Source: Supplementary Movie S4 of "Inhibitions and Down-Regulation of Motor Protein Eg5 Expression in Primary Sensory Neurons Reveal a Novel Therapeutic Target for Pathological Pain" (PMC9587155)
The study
The authors block or knock down Eg5, a kinesin known from cell division, in rat dorsal root ganglion (DRG) neurons and examine pain behaviour, the heat-sensitive channel VR1, axonal transport and membrane trafficking.

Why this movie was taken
It is one of three photobleaching movies (S3 to S5) of cultured DRG neurons under vehicle, the Eg5 inhibitor monastrol (100 µM), or monastrol with the PI3K/Akt activator YS-49. By file order this is probably the monastrol cell, but the file does not say so. Green is FM1-43 (5 µM, 90 s), a dye loaded into the cell membrane. The box marked 2 is probably the measured region; the paper gives such regions as 15 × 15 µm, about a quarter of the membrane. Protocol: six images 2 s apart, one strong 405 nm bleach (20 s), then 43 images 1.6 s apart. No clock or scale bar is visible.

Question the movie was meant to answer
How does membrane dye fluorescence in the bleached region change over time under this treatment?

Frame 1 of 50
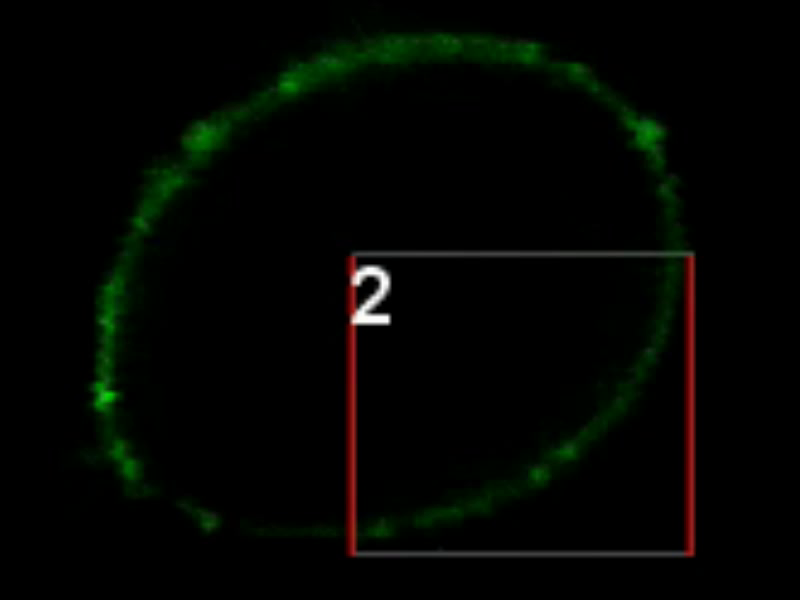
The cell is the rounded body of a sensory neuron, and its surface is a fluid lipid bilayer that vesicle fusion adds to and endocytosis removes from. FM1-43 slips into the outer leaflet, where it fluoresces strongly, but its charged head keeps it from flipping inward. The stained rim therefore reports the plasma membrane. The dark interior shows no large internal store of dye, but the display cuts faint signal to black, so weakly stained vesicles could be hidden. In cultured DRG neurons FM1-43 can also enter through mechanically opened channels (PMC1779769).

The staining is uneven. Bright knots and thicker stretches probably mark folds, membrane cut obliquely or clustered vesicles just beneath the surface, while the rim nearly disappears along one short stretch outside the box. The boxed membrane is continuous but only a little over half as bright as the rest, with two bright spots close together and a third near the box's lower edge, so its recovery must be judged against its own starting level.

By the protocol, this is the pre-bleach baseline. Bleaching will destroy dye locally, and any return must come from lateral diffusion out of neighbouring membrane, vesicle delivery, dye still in the bath, or dye leaving a reversible dark state. Eg5 crosslinks and slides microtubules, so if this is the monastrol cell, its inhibition could alter vesicle supply; diffusion itself should depend less directly on the motor.

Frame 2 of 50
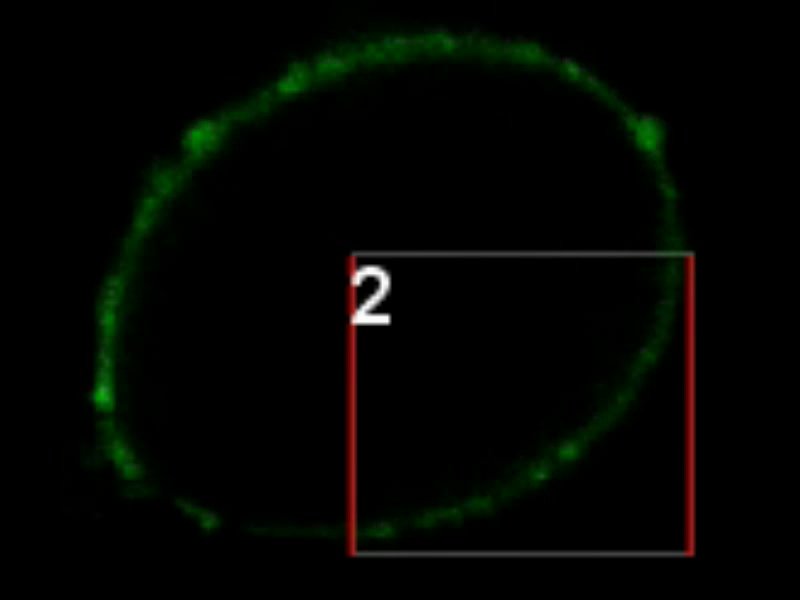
The neuron's surface is at steady state: over the roughly 2 s between baseline images, the FM1-43 rim keeps its outline, its large knots, the paired spots in the boxed membrane and the nearly unstained stretch outside it. The finer changes in texture along the rim are no larger than image noise and do not show vesicles fusing or budding. The interior stays dark, so no dye uptake is detectable yet.

The persistence of the knots is informative. If the box is 15 µm wide, they span about 1–2 µm, and lipid-like dyes in other cell membranes typically spread that far within seconds. A mere local excess of freely moving dye should therefore have begun to blur, so the knots more probably mark extra membrane, such as folds, or clustered vesicles. Individual dye molecules could still be exchanging through them unseen, which unbleached images cannot reveal.

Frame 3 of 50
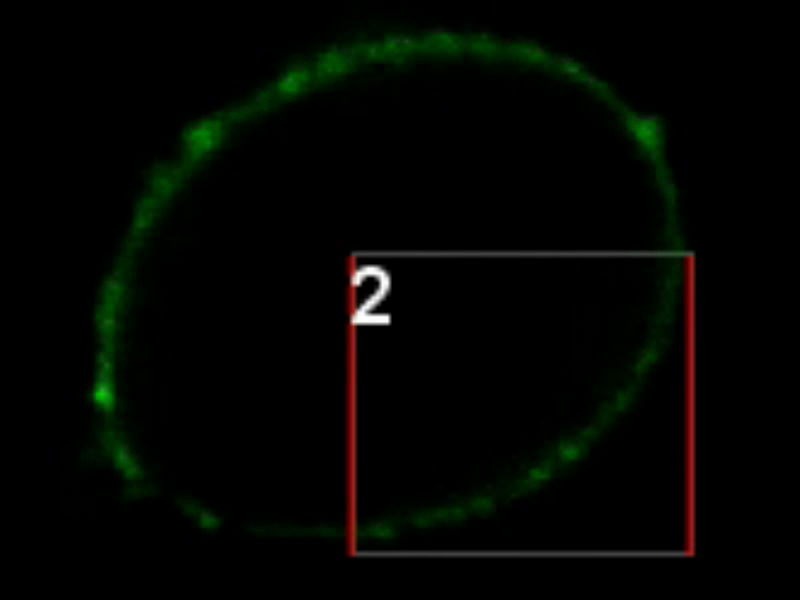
The neuron's surface keeps its architecture through a third baseline image, about 4 s into the recording by the protocol: the FM1-43 rim holds its outline, its main knots and the two spots in the boxed membrane, and no dye uptake is detectable inside. The rim outside the box is, however, about 6% dimmer than in the first image, and the dimming affects nearly every stretch alike. A uniform loss fits bleaching by the imaging light or dye leaving the membrane for the bath, rather than local membrane retrieval; a coarser first image may exaggerate it.

The knots have now outlasted twice the earlier interval, which strengthens the case that they are folds or clustered vesicles rather than passing pools of free dye. A stable outline does not mean an idle membrane: insertion and removal could balance, and single small vesicles would add too little dye to see here. The nearly unstained stretch also persists, probably because the membrane there lies out of focus or is shielded from dye by a contact.

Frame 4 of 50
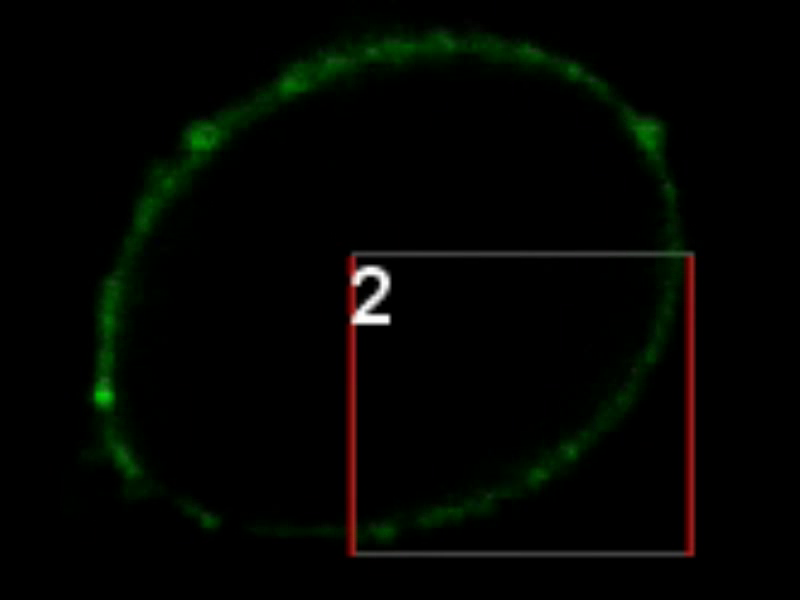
The neuron's surface keeps its structure through the fourth baseline image, about 6 s in by the protocol, while FM1-43 continues to fade slowly. The rim outside the box is now about 8% dimmer than in the first image and the boxed membrane about 4% dimmer, with the outline, large knots and paired spots unchanged and no dye uptake detectable inside. Imaging bleaching or slow loss of dye to the bath would fade membrane everywhere; endocytosis strong enough to explain it should leave stained vesicles inside, and none are visible, although faint ones could be missed.

The large knots remain filled, with their brightest part in the middle. Small changes in their texture are no larger than image noise and do not show a bleb or vesicle forming. They therefore still look like fixed folds or vesicle clusters.

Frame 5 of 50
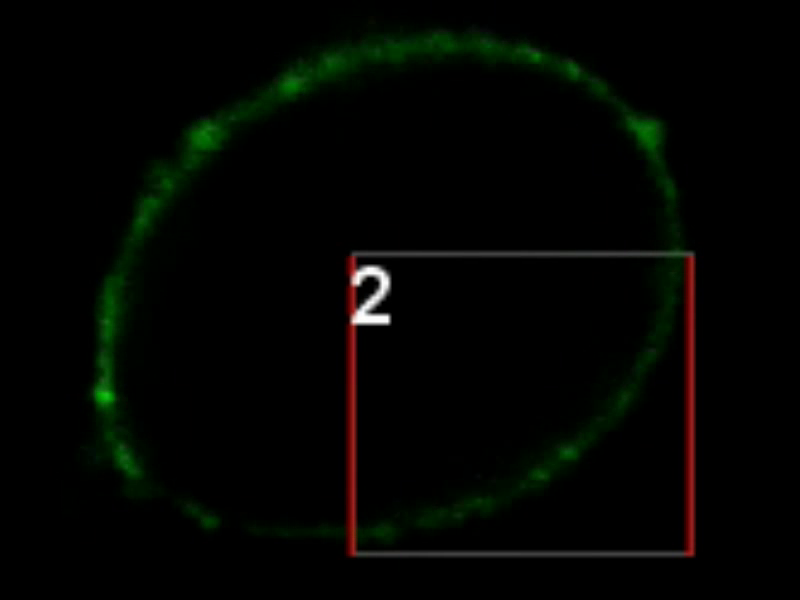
The neuron's surface still holds its structure in the fifth baseline image, about 8 s in by the protocol: the FM1-43 rim keeps its outline, main knots and nearly unstained stretch, the boxed membrane keeps its paired spots, and no dye uptake is detectable inside, so no net membrane movement is evident.

The stain is slowly fading, however. The outer rim is about 9% below its first-image level, and the boxed membrane is lower by a similar amount, although its value fluctuates more from image to image. The baseline is therefore a gently falling one. The decline is small beside what a strong bleach should cause, so a later abrupt loss confined to the box could still be attributed to the bleach, but slow changes afterwards will have to be compared with the unbleached rim.

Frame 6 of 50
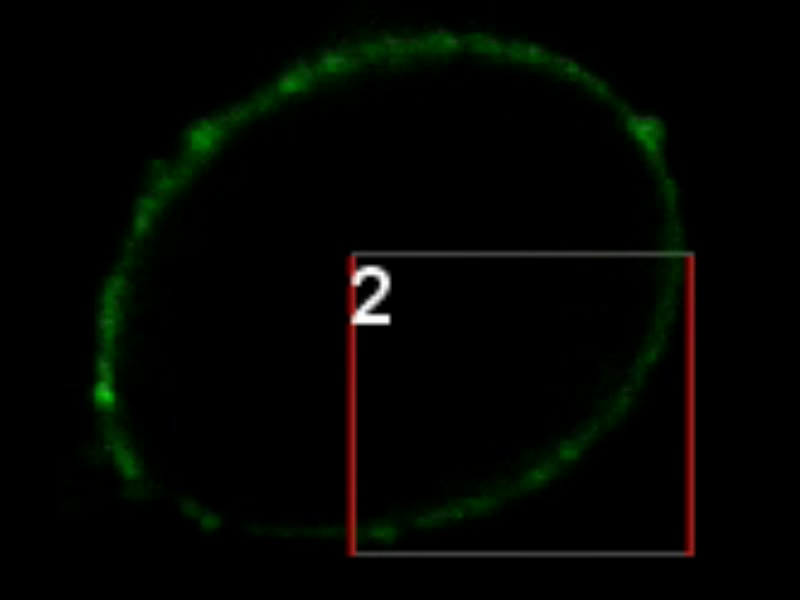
The neuron's surface keeps its structure in what should be the last baseline image, about 10 s in by the protocol. The FM1-43 rim keeps its course, its knots and the paired spots in the boxed membrane, which has not been bleached, and no dye uptake is detectable inside. Over the six baseline images the outer rim has lost about 9% of its signal and the boxed membrane about 5%, so dye is slowly being bleached by imaging or lost to the bath. The brightest knot looks slightly longer along the rim, but the change is too small to show vesicle fusion or dye spreading.

The unbleached surroundings will matter next. If lateral diffusion dominates, recovery should advance inward from the box edges, while vesicle delivery, rebinding from the bath or reversal of a dark dye state could restore signal throughout. The lower end of the boxed membrane adjoins a thin, dim stretch, so less dye may enter there, although membrane above and below the focal plane could also supply it.

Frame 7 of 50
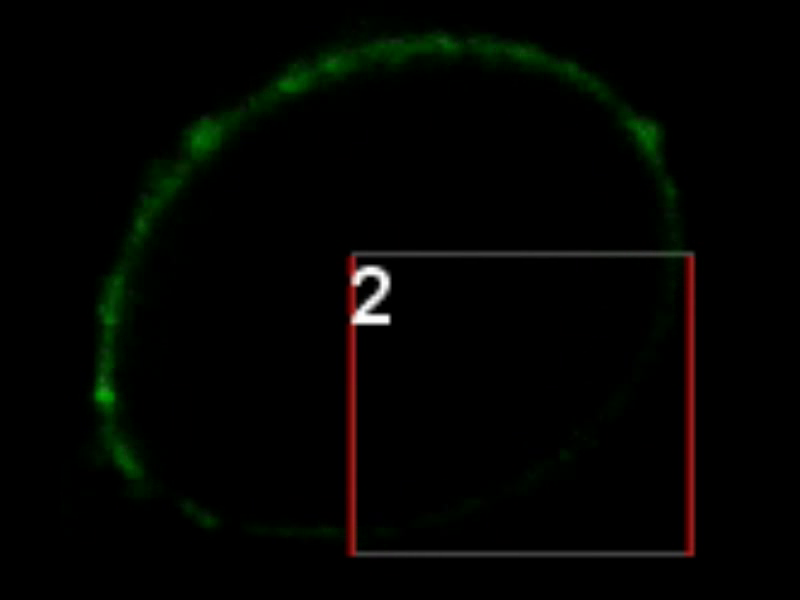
The bleach has destroyed most of the FM1-43 fluorescence in the boxed membrane, leaving about 14% of baseline, while distant membrane keeps its rim and knots. The faint rim left in the box follows its previous course, with no visible blebbing or retraction, so the neuron has lost working dye rather than membrane. Slightly brighter remnants mark the paired spots, as expected if a fold or vesicle cluster holds extra dye there.

The two ends of the bleached stretch differ. At the upper end the loss is graded over about 3 µm, if the box is 15 µm wide, and the rim just outside has dimmed too; mobile dye may have diffused in and been destroyed during the 20 s bleach, though stray bleaching light would look similar. At the lower end the boundary is sharp: membrane about 1 µm outside keeps most of its dye, while membrane about 1 µm inside has lost most. If that dim stretch is continuous membrane, dye crosses there very slowly.

The distant rim has also lost about 10% since the last baseline image, through continued dye loss, stray light or outflow toward the bleached area. This image sets the starting level for recovery, but the faint signal may combine surviving dye with dye that has already entered.

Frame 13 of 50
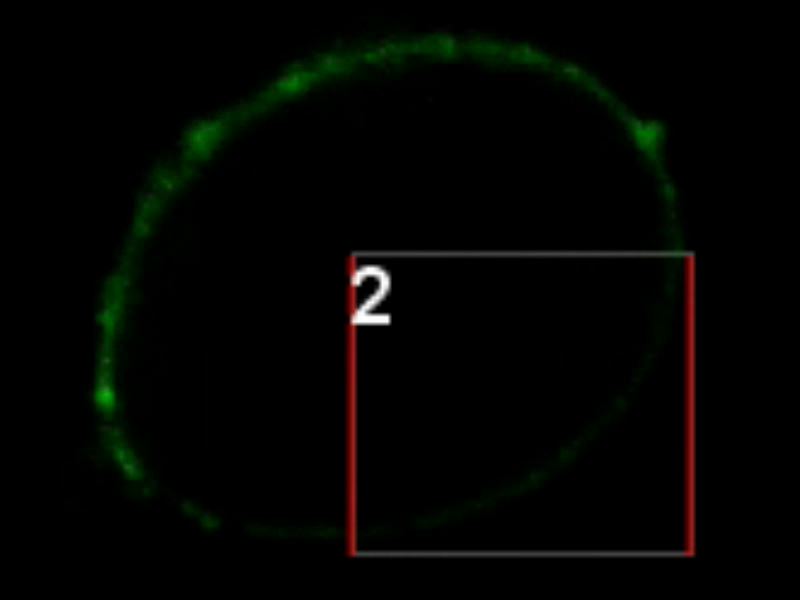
The bleached membrane regains working FM1-43: over about 10 s by the protocol, its signal climbs from about 14% to about 23% of baseline, and its patchy remnant becomes a nearly continuous rim along the same course. The unbleached rim does not brighten over the same images, so the gain is local to the bleached area. The paired spots return at their old sites, again about twice as bright as the membrane beside them, which means extra membrane at those sites has survived and regains signal in proportion.

The gain is greatest in the middle of the bleached arc and absent within about 2 µm of the lower edge, and no front advances from either end. This is the opposite of what inflow from the edges predicts: dye moving at about 1 µm²/s should have refilled the membrane nearest the edges first. The speed and spread fit better with dye leaving a reversible dark state, known to distort other photobleaching experiments (PMC4169462), although delivery of stained vesicles at many sites or dye from the bath could also contribute. No discrete fusion events are visible. Distant knots persist, so large-scale membrane rearrangement is not evident. Whether Eg5 affects this return cannot be told from one cell.

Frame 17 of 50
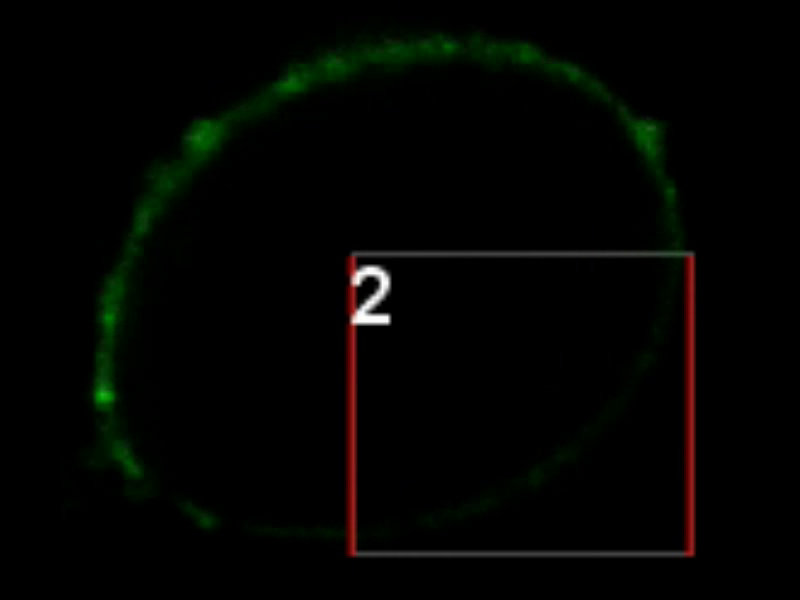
Recovery of the bleached membrane has slowed sharply: over about 6 s by the protocol, the boxed FM1-43 rim stays at roughly 22–26% of baseline, with image-to-image scatter but no clear net gain. The earlier rise from about 14% is several times larger than this scatter, so the membrane did pass through a brief fast phase, as dye leaving a reversible dark state would produce, before this slower one.

A near-plateau this short does not by itself mean that the dye is immobile. At about 1 µm²/s, diffusion across a bleached arc of some 20 µm would take tens of seconds to fill its middle. It should, however, already be raising the membrane beside the edges, and neither edge is leading. Slow bleaching by the imaging light could offset a small inflow.

The paired spots stand out at their original sites with about their original contrast, so they are lasting features of the membrane rather than newly delivered vesicles. No new bright spot appears and persists in the box. Distant knots stay in place and no dye uptake is detectable inside, showing no large-scale membrane rearrangement.

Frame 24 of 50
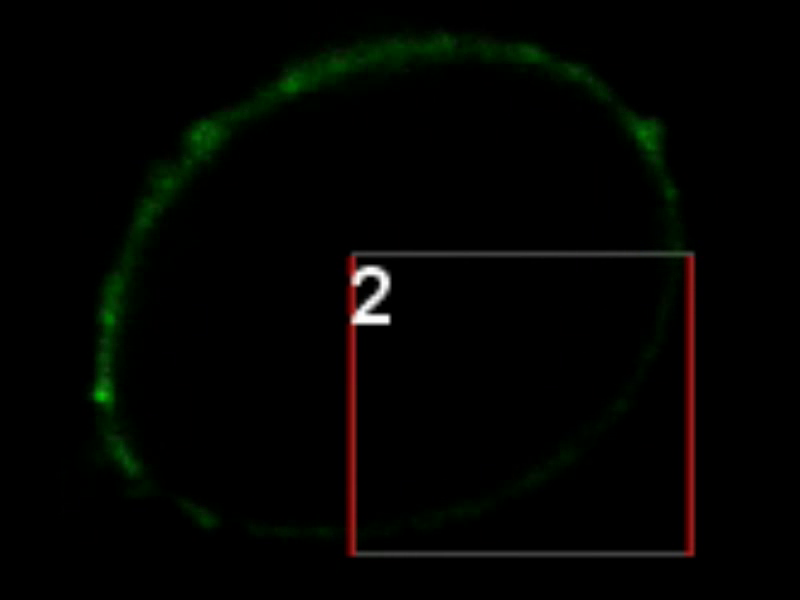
The bleached membrane still recovers very little: over about 11 s by the protocol, its FM1-43 rim stays near a quarter of baseline. No front advances from either edge, the stretch beside the lower edge remains the least recovered, and the boundary there stays sharp, so lateral inflow across it is slow at best. The near-plateau now spans about 18 s.

The unbleached rim is fading along almost all its length and now stands about 20% below baseline. This could be imaging bleaching, dye leaving the membrane for the bath, or some loss to the bleached area. If the boxed dye fades at the same rate, a flat signal in the box conceals a small continuing gain: measured against the unbleached rim, the boxed membrane edges up from about 28% to about 32% of its starting ratio. Because the bleach destroyed part of a probably finite dye pool, even fully mobile dye need not restore the baseline.

The large knot changes texture without moving, so this is not evidence of vesicle fusion. Apart from the paired spots at their original sites, no persistent bright spot appears in the box to suggest bulk delivery.

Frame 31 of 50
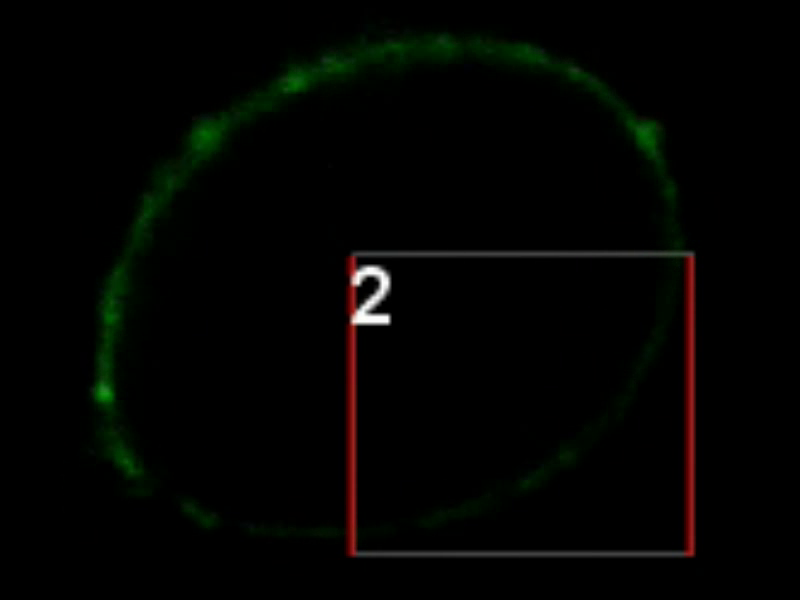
The bleached membrane is regaining FM1-43 slowly: over about 11 s by the protocol, its signal creeps from about 25% toward 28% of baseline, only slightly more than the scatter between images. The paired spots stay at their original sites, a little over twice as bright as their flanks, as they were before the bleach. Fixed folds or vesicle clusters that regain signal in step with the surrounding membrane would look like this, whereas a single fusion event should brighten abruptly and then spread.

Both ends of the bleached stretch remain no brighter than its middle, about 38 s after the first post-bleach image. Dye entering from the edges should give the reverse pattern, so diffusion limited only by distance and supply is now hard to sustain; slow or hindered lateral movement fits better.

The unbleached rim is now about 23% below baseline although its knots persist, so the slow dye loss continues. Part of any gain measured relative to it therefore comes from this falling reference. No lost dye is detectable inside the cell, although faintly stained vesicles could be missed.

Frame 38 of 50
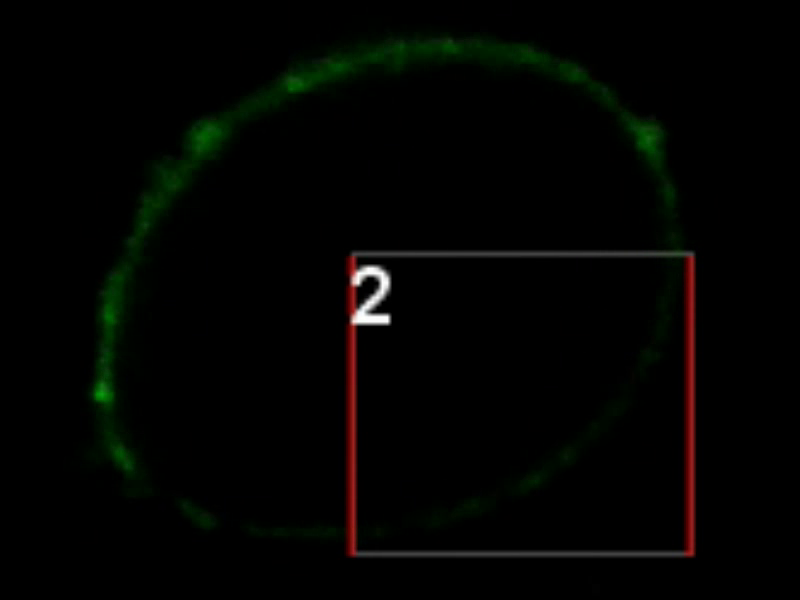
The bleached membrane shows no further gain in FM1-43 over about 11 s by the protocol: its rim stays near 28% of baseline, roughly 50 s after the first post-bleach image. The paired spots still mark their original sites with about their baseline contrast and are not gaining on the membrane around them, so they behave as fixed folds or clusters rather than growing dye stores.

By now, dye diffusing at about 1 µm²/s should have moved some 10 µm or more along the membrane, so distance alone does not explain the weak return. Slower movement is plausible: a lipid dye in red blood cells, for example, was measured at about 0.08 µm²/s (PMC11098875). A depleted dye pool and imaging bleaching probably add to the deficit.

On the unbleached side, the membrane beside the large knot keeps the low outward shoulder it had before the bleach. It varies in clarity but does not grow, so it is probably a standing fold or small bulge and not evidence of vesicle fusion.

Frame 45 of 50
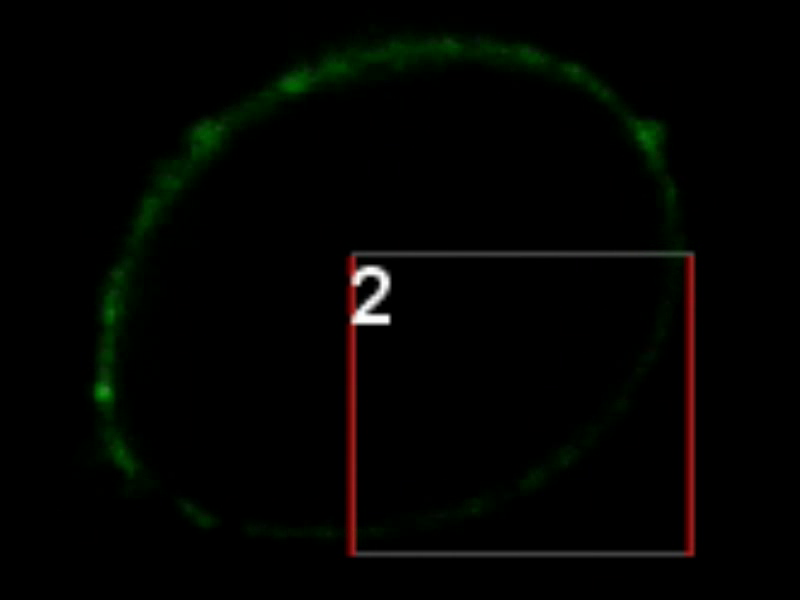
The bleached membrane remains on its low plateau: over about 11 s by the protocol, its FM1-43 rim stays near 27% of baseline, about a minute after the first post-bleach image. The patches in the lower middle of the box sit where the paired spots lay before the bleach, so they mark membrane that always held more dye, and their contrast is not growing.

The edges are informative. Within about 2 µm of the lower edge the boxed membrane still has only about 14% of its baseline signal, while membrane about as far outside keeps about 70%; free diffusion at 1 µm²/s would have erased so sharp a step. At the upper end, brighter membrane around the nearest knot lies only about 5 µm away if the box is 15 µm wide, yet the stretch just inside is no better recovered than the middle of the arc. Slowed lateral exchange is therefore likely, although the dim stretch below could also be tilted or shielded membrane.

The shoulder beside the large distant knot shows no growth while the knot stays put, favouring a standing fold with some focus or image noise over a forming bulge.

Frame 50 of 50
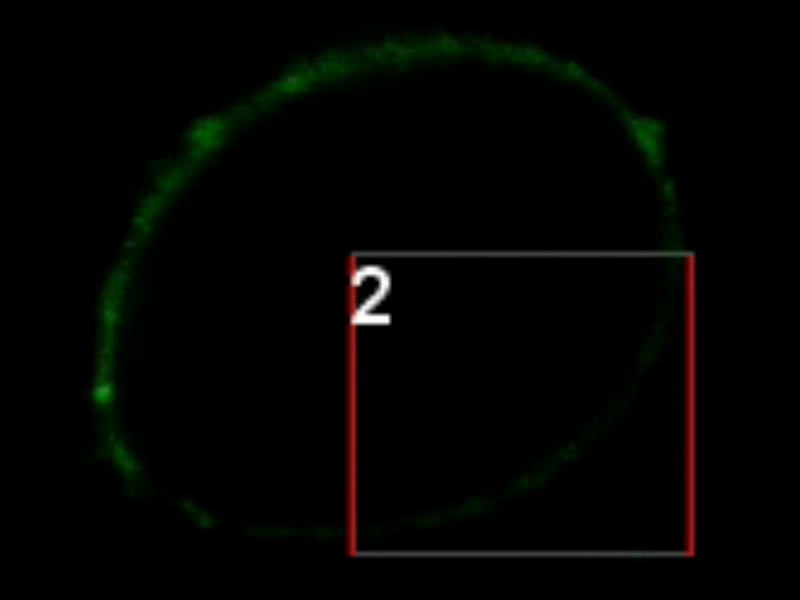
The bleached membrane ends the recording on its low plateau at about 27% of baseline, with no net FM1-43 gain over the last 8 s by the protocol, nearly 70 s after the first post-bleach image. The unbleached rim has faded to about 71% of its own baseline, so relative to it the boxed membrane has reached about 38%. The paired spots remain at their original sites, and the knots elsewhere hold position, so no large membrane rearrangement is evident.

The persistent deficit, together with the fading of unbleached membrane, argues against abundant bath dye, which would probably rebind. Nor did recovery lead from the edges: the boundary at the box's lower edge is still sharp, which argues against free lateral diffusion as the main source. The early, widespread rise fits partial reversal of a dark dye state, with stained-vesicle delivery or slow lateral exchange as possible smaller contributors. Only vesicles already carrying dye could restore signal, and no large store of them is visible inside, though faint ones could be hidden. Unstained vesicles could fuse here unseen, so weak recovery does not mean exocytosis has stopped; any role for Eg5 needs corrected traces compared with vehicle cells.

